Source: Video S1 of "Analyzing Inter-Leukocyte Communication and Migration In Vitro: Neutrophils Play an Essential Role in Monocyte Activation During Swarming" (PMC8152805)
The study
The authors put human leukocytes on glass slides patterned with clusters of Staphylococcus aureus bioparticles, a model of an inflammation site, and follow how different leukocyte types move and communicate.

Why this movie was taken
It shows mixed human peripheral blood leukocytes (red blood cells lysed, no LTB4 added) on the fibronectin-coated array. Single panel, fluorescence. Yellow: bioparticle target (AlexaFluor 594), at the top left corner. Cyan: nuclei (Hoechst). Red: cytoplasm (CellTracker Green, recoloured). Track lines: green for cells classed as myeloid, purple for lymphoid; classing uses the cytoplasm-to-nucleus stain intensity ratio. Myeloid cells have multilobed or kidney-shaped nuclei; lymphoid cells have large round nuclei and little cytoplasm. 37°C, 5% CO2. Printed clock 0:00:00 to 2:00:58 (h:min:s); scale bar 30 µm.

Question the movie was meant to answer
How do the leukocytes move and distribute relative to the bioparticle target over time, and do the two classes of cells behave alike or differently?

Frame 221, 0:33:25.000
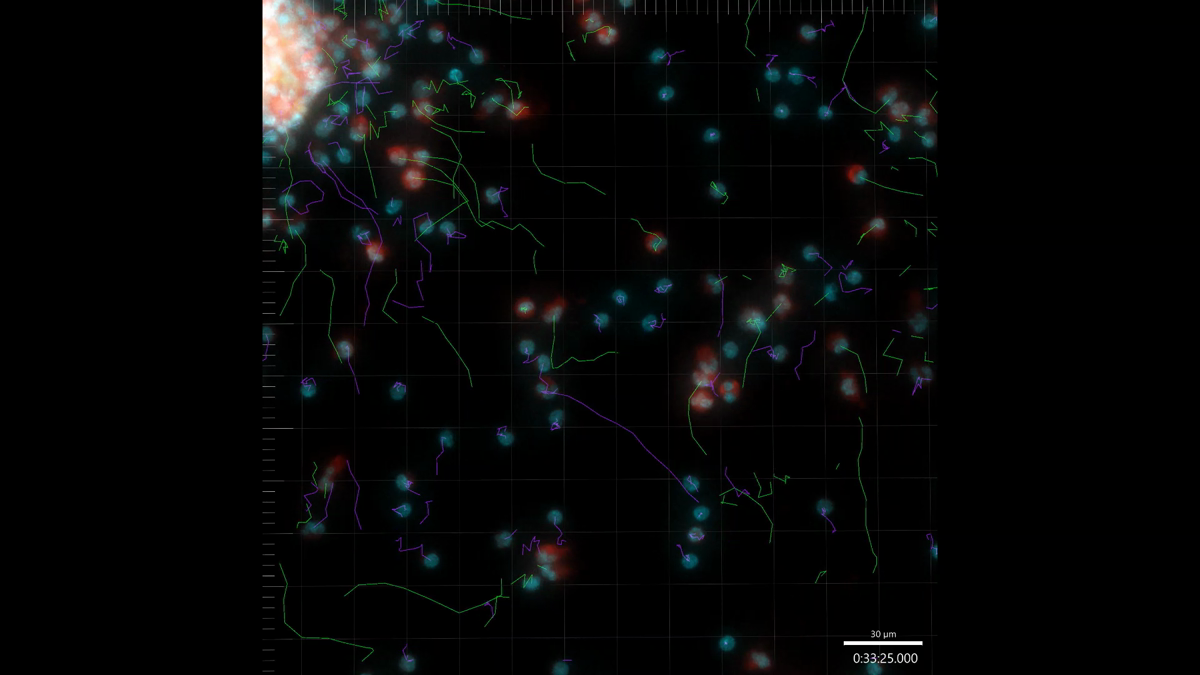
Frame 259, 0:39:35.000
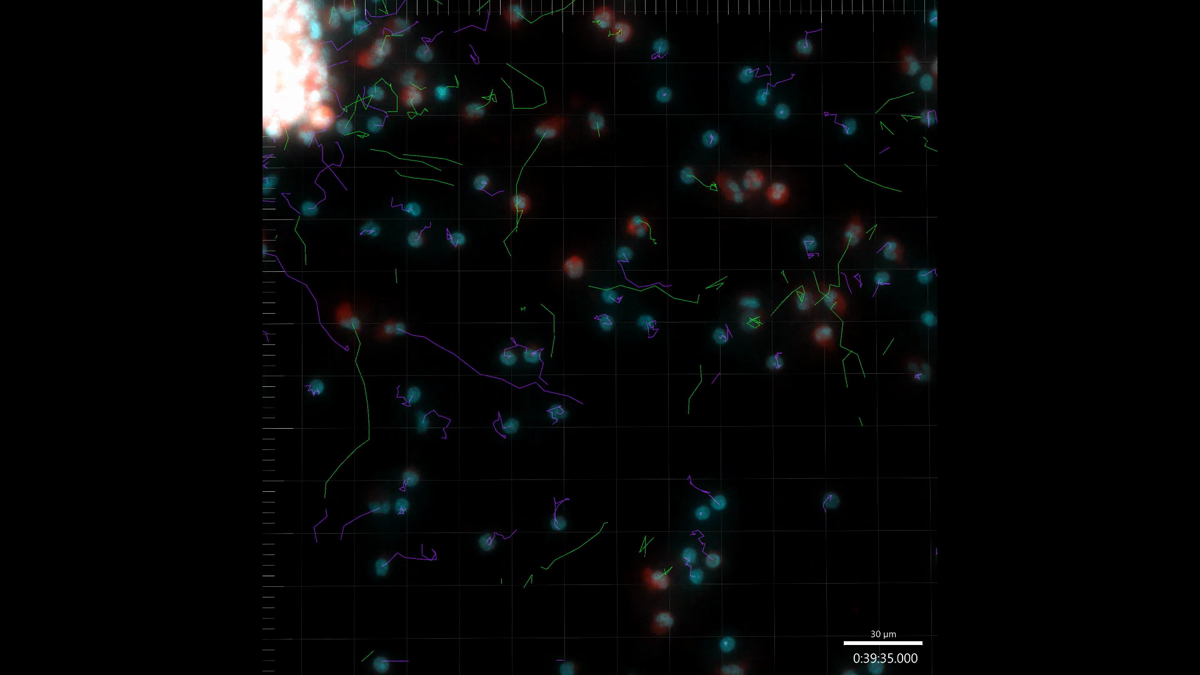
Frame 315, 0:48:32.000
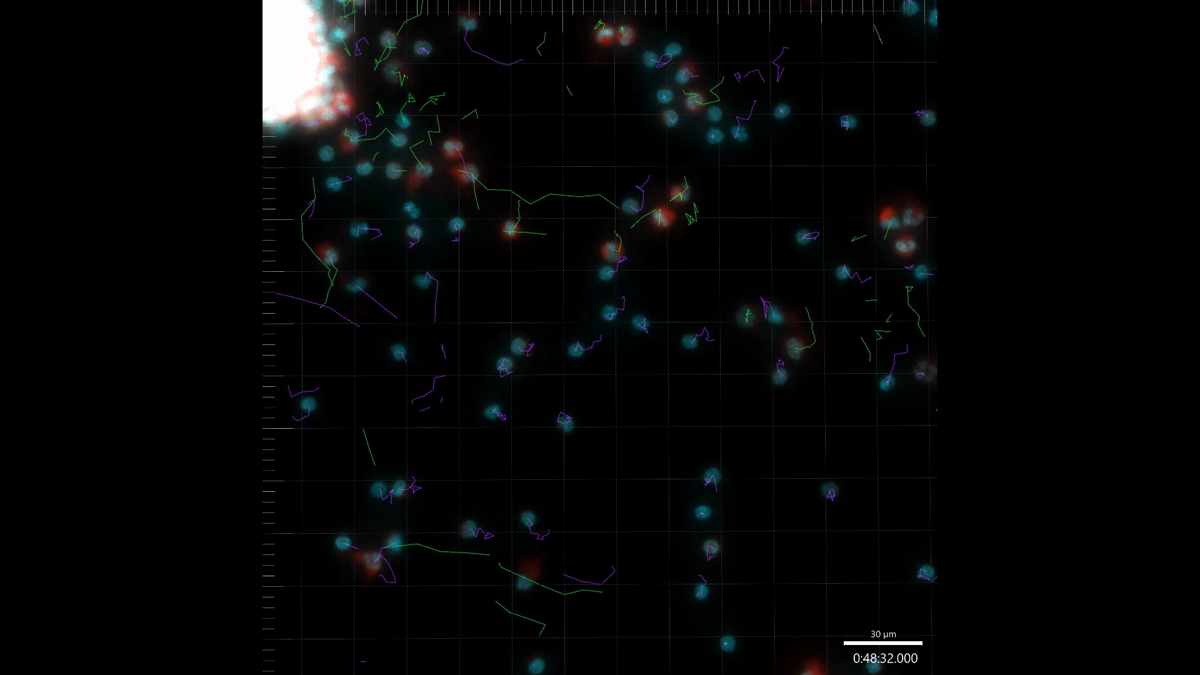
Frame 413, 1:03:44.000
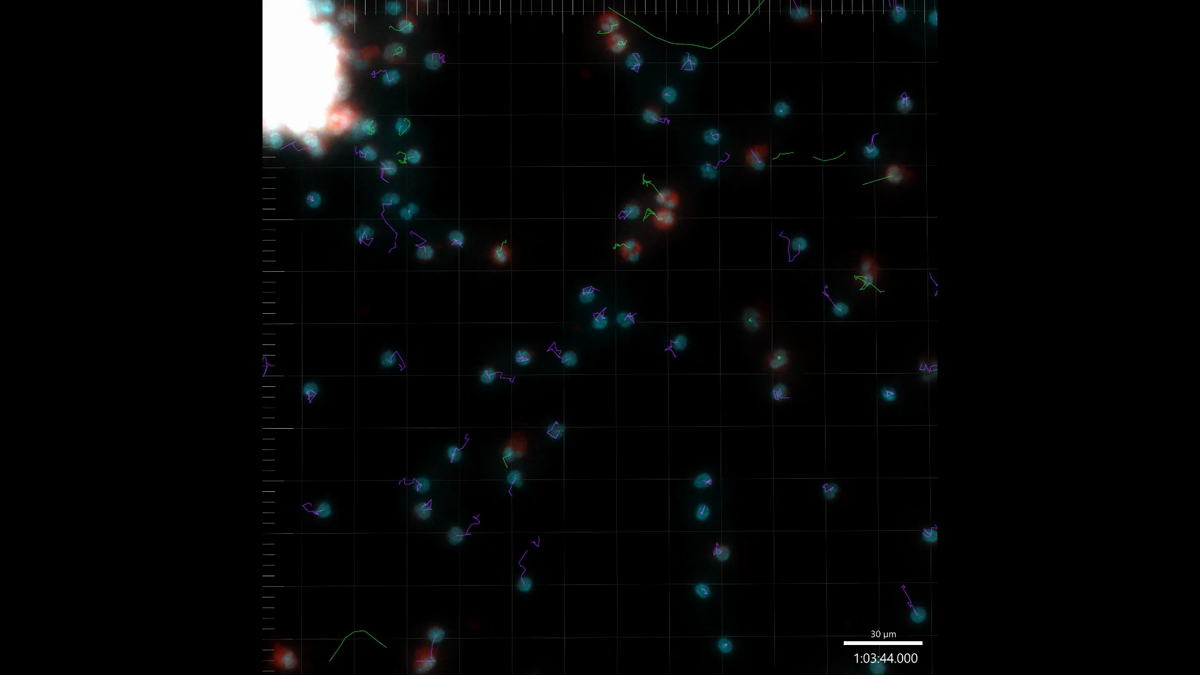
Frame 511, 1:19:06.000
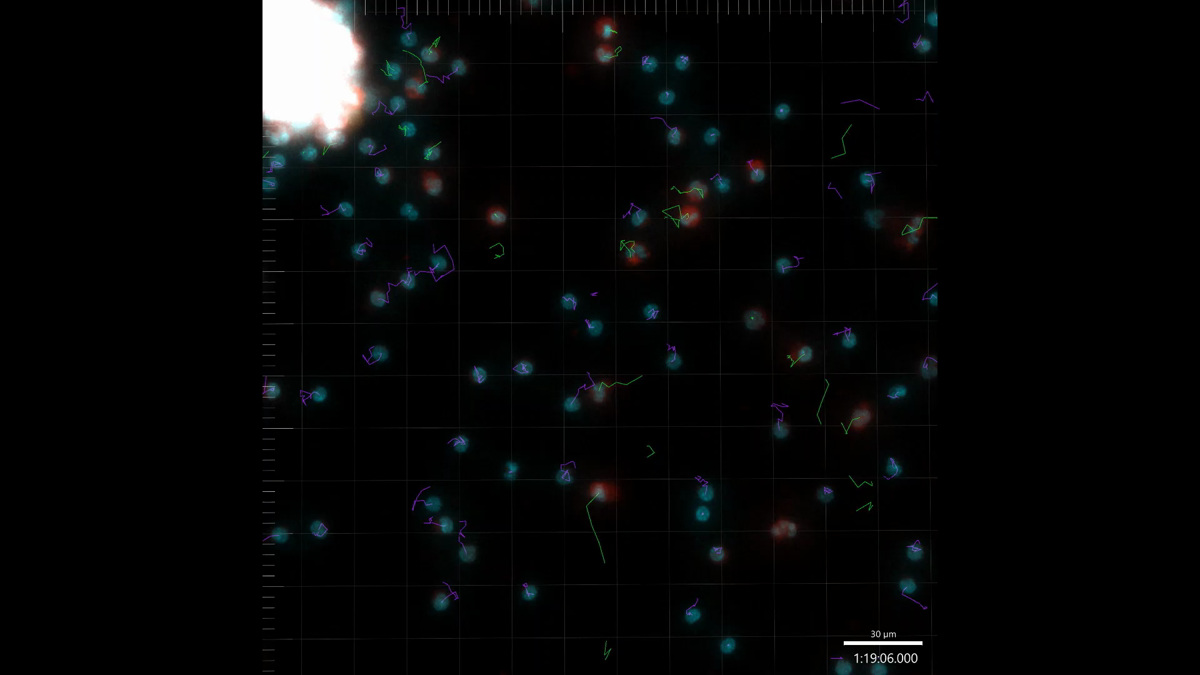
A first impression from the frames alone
A lymphoid-like cell travels targetward as the trailing partner of a migrating myeloid cell. Seen: a round, cytoplasm-poor cell stays about one cell diameter behind a myeloid cell over roughly 75 µm, matching its turns. The two are still side by side after the myeloid cell slows (frames 402-446), while nearby lymphoid cells hardly move. Known: lymphocytes do not normally swarm to bacteria, and crawling neutrophils have a sticky uropod and can shed membrane. Inference: physical towing, or following a trail left by the neutrophil, could bring lymphocytes to an inflammation site without their sensing the target. It is one clear case, and the fixed spacing favours a tether over independent guidance.

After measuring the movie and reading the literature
Crawling white cells drag idle lymphocytes behind them
In mixed human blood cells, a crawling neutrophil-like cell took a lymphocyte-like cell about 80 micrometres along and then left it; three more such tows were seen by eye in two films, but none was seen to deliver its passenger to the bacteria.

The event is real. In Video S1 a myeloid-like cell, red in front with a lobed nucleus behind, crawls up from below with a round, cytoplasm-poor cell at its rear. Over frames 367-405 the follower moved 77 um net at a spacing of 10.4 +/- 1.3 um, while 45 bystander lymphoid tracks moved a median 4.4 um. It paused with its leader. When the leader left, the follower stayed within 4.2 um for about 20 min. That release was measured in this one pair.

It is not unique, and not only trailing. S1 holds 10 sustained coupled bouts against 0.3 expected from time-shifted tracks, but from only 6 of 134 lymphoid tracks, one of which supplies four. Two more tows and one shove are clear by eye. In fast paired steps the myeloid cell is behind more often than ahead (68 vs 39).

Video S2 repeats it less cleanly. Lymphoid cells there drift one way while myeloid cells do not, probably slow flow on loosely attached cells. With drift removed, 12 bouts exceed all 22 nulls (mean 3.1, max 10); without it they do not stand out. One tow was confirmed by eye. One anucleate red particle stays at the rear of a crawling cell through turns for about 4.5 min and is then left, so carriage needs no motile cargo.

Passive displacement is my best explanation for the main pair, but it is inferred. No tether is resolved. At 40 s sampling, close trail-following is not excluded, and a fixed-length tow fits the other two S1 pairs poorly, with errors up to 7 and 11 um. Half of the fast lymphoid steps in S1 have no myeloid cell nearby, and in S2 lymphoid cells far from myeloid cells are the faster ones. Lineage and adhesion molecules are untested.

The proposed role, bringing lymphocytes to the inflammation site, is not supported: the three S1 tows approached the target by 77, 13 and -5 um, and 0 of 3 reached the swarm while towed.

Both figures of this experiment pool the lymphoid cells. The passages read mention mild lymphoid speed-up, some activation and edge accumulation, but no pairs or drift. Neutrophils carrying bacterial microcolonies at the rear are published (PMC3174955). Lymphocyte-like cargo was not found in my searches. This is a new example of a known kind, and a warning that some lymphoid displacement in mixed-cell assays may be passive.

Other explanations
1) Follower crawls by itself along the leader's trail (about 12% for main pair; not excluded). For: within 0.5-2.9 um of the leader's path, and poor fit of a rigid tow in the two other pairs. Against: did not close the gap in the roughly 6 min pause, did not follow at departure, then nearly still; anucleate particle also carried; shoves are as common as or commoner than tows in S1.
2) Follower is a dim myeloid cell (10-15%; independent of the mechanics). For: the paper's classifier is 85.4% accurate for lymphoid cells (Fig 1D); nucleus mottled or indented in some frames. Against: median red 0.0 vs 8.6 for the leader, purple track line. Untested by marker.
3) Bulk flow or stage drift (<3% for main pair): S1 median drift 0, bystanders still. Real in S2.
4) Chance or linking errors (<3% for main pair, checked by eye; possible for the cluster bouts of tracks 118 and 161): null 0.3 vs 10.
5) Shared chemotactic guidance (<3%): shared turns and stop, still neighbours, no motion after separation.

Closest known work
Nearest opened: PMC3174955. Neisseria microcolonies bind the rear (uropod) of crawling human neutrophils, are carried away, and can detach; it cites latex beads moved from front to rear. Same: reversible carriage at a neutrophil's rear. Differs: bacteria held by pili. Left as new: lymphocyte-like cells as cargo, and shoving as well as towing.
PMC6364505 (abstract only): Dictyostelium carry microparticles by unspecific adhesion; differs in organism and cargo.
PMC7806483 (abstract only): migrating neutrophils leave vesicle trails; relevant to rival 1.
PMC8152805 (source, opened): same films, not described in passages read.
Searches 28-31 and 36-38 found no report of neutrophils towing lymphocytes; they cover open PMC titles and abstracts only, so absence is weak evidence.

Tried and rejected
Tether in the red channel: none resolved in the main pair. Tow versus trail by path shape: both fit the main pair, and the rigid tow fits the two other S1 pairs poorly. S2 bouts without drift subtraction: not clear of null. S2 lymphoid speed against myeloid distance: opposite to the prediction, 36% of steps >4 um within 15 um vs 62% beyond 40 um, with drift a likely confound; in S1 19.7% vs 4-6%. Targetward delivery: against. Marker, high-rate and blocking tests cannot be run on these films.

